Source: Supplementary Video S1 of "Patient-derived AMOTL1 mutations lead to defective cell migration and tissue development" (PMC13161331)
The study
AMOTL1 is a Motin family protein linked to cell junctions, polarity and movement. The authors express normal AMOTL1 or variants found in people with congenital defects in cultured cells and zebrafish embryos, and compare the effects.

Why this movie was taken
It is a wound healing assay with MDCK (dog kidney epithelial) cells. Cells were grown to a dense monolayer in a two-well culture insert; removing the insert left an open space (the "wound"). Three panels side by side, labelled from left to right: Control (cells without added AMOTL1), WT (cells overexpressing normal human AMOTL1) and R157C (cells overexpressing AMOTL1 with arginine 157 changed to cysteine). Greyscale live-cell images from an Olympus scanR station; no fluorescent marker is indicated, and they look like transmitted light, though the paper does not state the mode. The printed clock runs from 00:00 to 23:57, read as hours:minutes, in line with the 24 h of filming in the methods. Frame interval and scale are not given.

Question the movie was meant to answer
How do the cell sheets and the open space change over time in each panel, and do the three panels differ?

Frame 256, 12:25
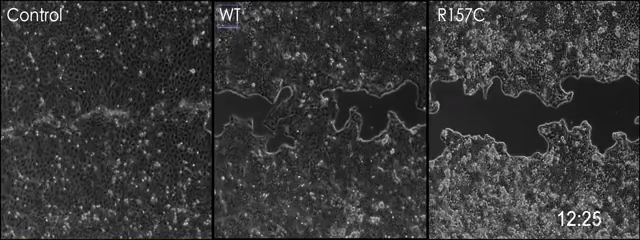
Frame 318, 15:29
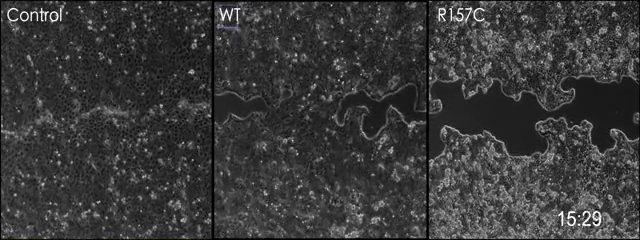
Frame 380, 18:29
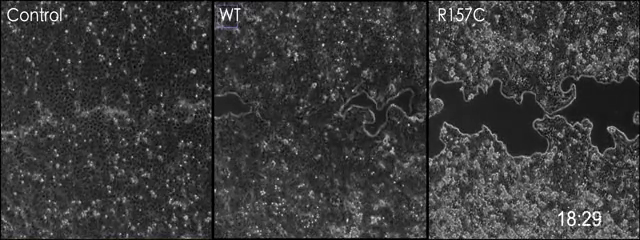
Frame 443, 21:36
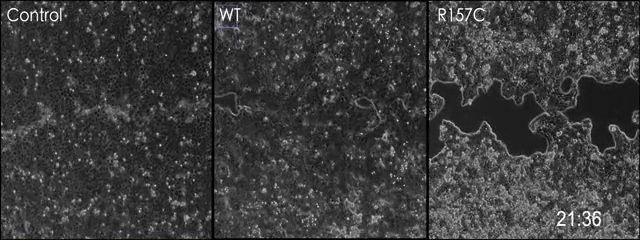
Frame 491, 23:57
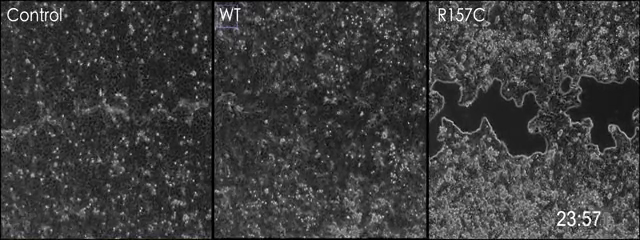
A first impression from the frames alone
A tiny enclosed hole in the R157C sheet stays open while a comparably small WT opening seals over the same hours. Seen: the R157C arm closes into a ring by about 21:10 to 21:36, and the hole stays round, smooth-rimmed and little smaller at 23:57. In WT, a small opening present at 21:36 shrinks from all round, is accompanied by radiating creases, and is gone by about 23:20. Established: small round epithelial gaps usually close by purse-string contraction, crawling, or both. Inference: the R157C deficit is not only slow crawling into a wide space. Its cells may form a ring that cannot shorten, or the ring may pull against a sheet too stiff, thick or crowded to yield. This qualifies the idea in the notes that joining is spared: making contact and contracting a closed ring may be separable. Only one hole per condition is seen, and the R157C hole is surrounded by brighter, possibly thicker cells.

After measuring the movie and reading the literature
A mutant sheet's small hole stays open
One small hole enclosed by kidney cells carrying the AMOTL1 R157C variant barely shrank in three hours while one similar hole among cells with normal AMOTL1 closed, but most of the mutant rim had stopped many hours before the hole existed, so the simplest reading is a stalled edge and a fault in ring contraction is untested.

No test of cause was possible: there is one R157C hole, no second movie and no actin or myosin marker.

The observation is real for that one hole. In the R157C panel a hooked arm meets its own sheet between about 20:31 and 21:12 and encloses a hole. Over the last three hours it shrinks by only 4-12%, depending on method. One WT hole that starts at the same size loses 91% in two and a half hours and then vanishes. At matched size the WT radius shrinks at 0.90 px/h, against 0.05 in R157C. The R157C hole is bare substrate, part of the wound until it was cut off, and drift is small.

What the hole says about contraction is much less clear. The first reader took it as a test of whether a closed ring can shorten. But the left and top rims had been still since 5.7 h and the bottom rim since 8.7 h, when this was an open bay. The arm put a lid on an edge already at rest. While the hole existed, 38 of 56 sampled columns of open R157C edge, not part of any closed ring, also moved by a pixel or less. This fits the paper's account of slow, poorly adherent R157C cells. Ordinary MDCK cells left a 100 um non-adhesive gap unclosed after about 40 h, so lost crawling might suffice; the size match is inferred.

Three measurements or findings go the other way. The WT hole accelerates after it is isolated, from 0.9 to 2.9 px/h, so it may gain a hole-specific drive that R157C lacks, although the R157C hole never became small enough for a full comparison. Earlier in the film the open edge beside the R157C bay crept forward in 7 of 9 columns while the bay's own rim hardly moved. And published MDCK concave edges on adhesive substrate are normally the fast ones. My own curvature test was too coarse, and showed no R157C penalty for concave edges. Crowding is also open, since tissue round the R157C hole is brighter.

Also corrected: the WT hole did not close from all round; its lower rim stayed pinned.

Figure 4A outlines the bay at 18 h, still open, and the text read does not discuss holes. I favour a local instance of the known migration defect, at about 65%. The decisive test is matched small gaps in R157C and WT sheets with rim ablation and a myosin reporter.

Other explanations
Ring or concave edge cannot contract (first reader), about 20%. For: smooth concave rim still for many hours; WT hole accelerates after isolation and R157C does not; the bay was stiller than neighbouring edge. Against: arrest predates the ring; most open edge is equally still during the hole's life (38 of 56 columns); no myosin marker; n = 1.
Sheet too crowded, thick or stiff to yield, about 10%. For: tissue round the R157C hole is brighter and more textured (mean 61, SD 26) than round the WT hole (48, SD 19), and the whole panel is brighter. Against: brightness is not thickness and panels may be scaled differently; the central lobe of the same sheet does move (upper edge at x = 520 from y = 88 to 104).
Local substrate or coating defect, about 4%. For: the bay is still for very long. Against: slow closure of R157C holds in n = 5, though that does not test this spot.
Dome, rounded cells or imaging artefact, about 1%: the hole is continuous with the open gap before enclosure and drift is small.

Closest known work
PMC13161331 (source, opened): same cells and movie; slow closure and poor adhesion, not the fate of the hole.
PMC4309897 (opened by passages), nearest: MDCK cells fail to close 100 um non-adhesive gaps after about 40 h. Same: MDCK, persistent hole of roughly similar inferred size. Differs: unmodified cells on a non-adhesive patch, no AMOTL1.
PMC4510701 (opened by passages): edge speed depends on curvature; concave MDCK edges are fast and cable-driven. Same: MDCK gap edges. Differs: designed gaps and drugs, no AMOTL1.
PMC12527913 (abstract only): convex edges crawl, concave edges use purse-string-like movement.
PMC3390890: could not be opened.
Left as new: one R157C-enclosed hole that stays open, made from a bay already at rest. No closer AMOTL1 case found.

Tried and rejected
My first account, that each hole simply keeps the motion of its earlier edge, was dropped for WT: its rims accelerate after isolation. It stands only for R157C.
Fixed threshold leaked for the WT and control holes; replaced by ray-traced rim peaks for WT and R157C. Texture mask does not detect the R157C hole, so it is not used there. Control pockets by that mask shrink from 477 to 101 px2 in about 1.2 h and 397 to 64 px2 in about 1.4 h, and close by eye; they start larger by a different method and are not size-matched. WT left-border pocket touches the panel edge and leaves a remnant; not counted. Edge speed against curvature: first pass inflated by merging fronts, second limited by whole pixels. Single-column rim values with jumps at steep edges or rim-peak switching (x = 520 and 450 and 460 upper edge; hole right rim at y = 85, frame 491) are not read as motion; the two upper-edge jumps of 16-20 px are nevertheless left in the 56-column count, as advances.

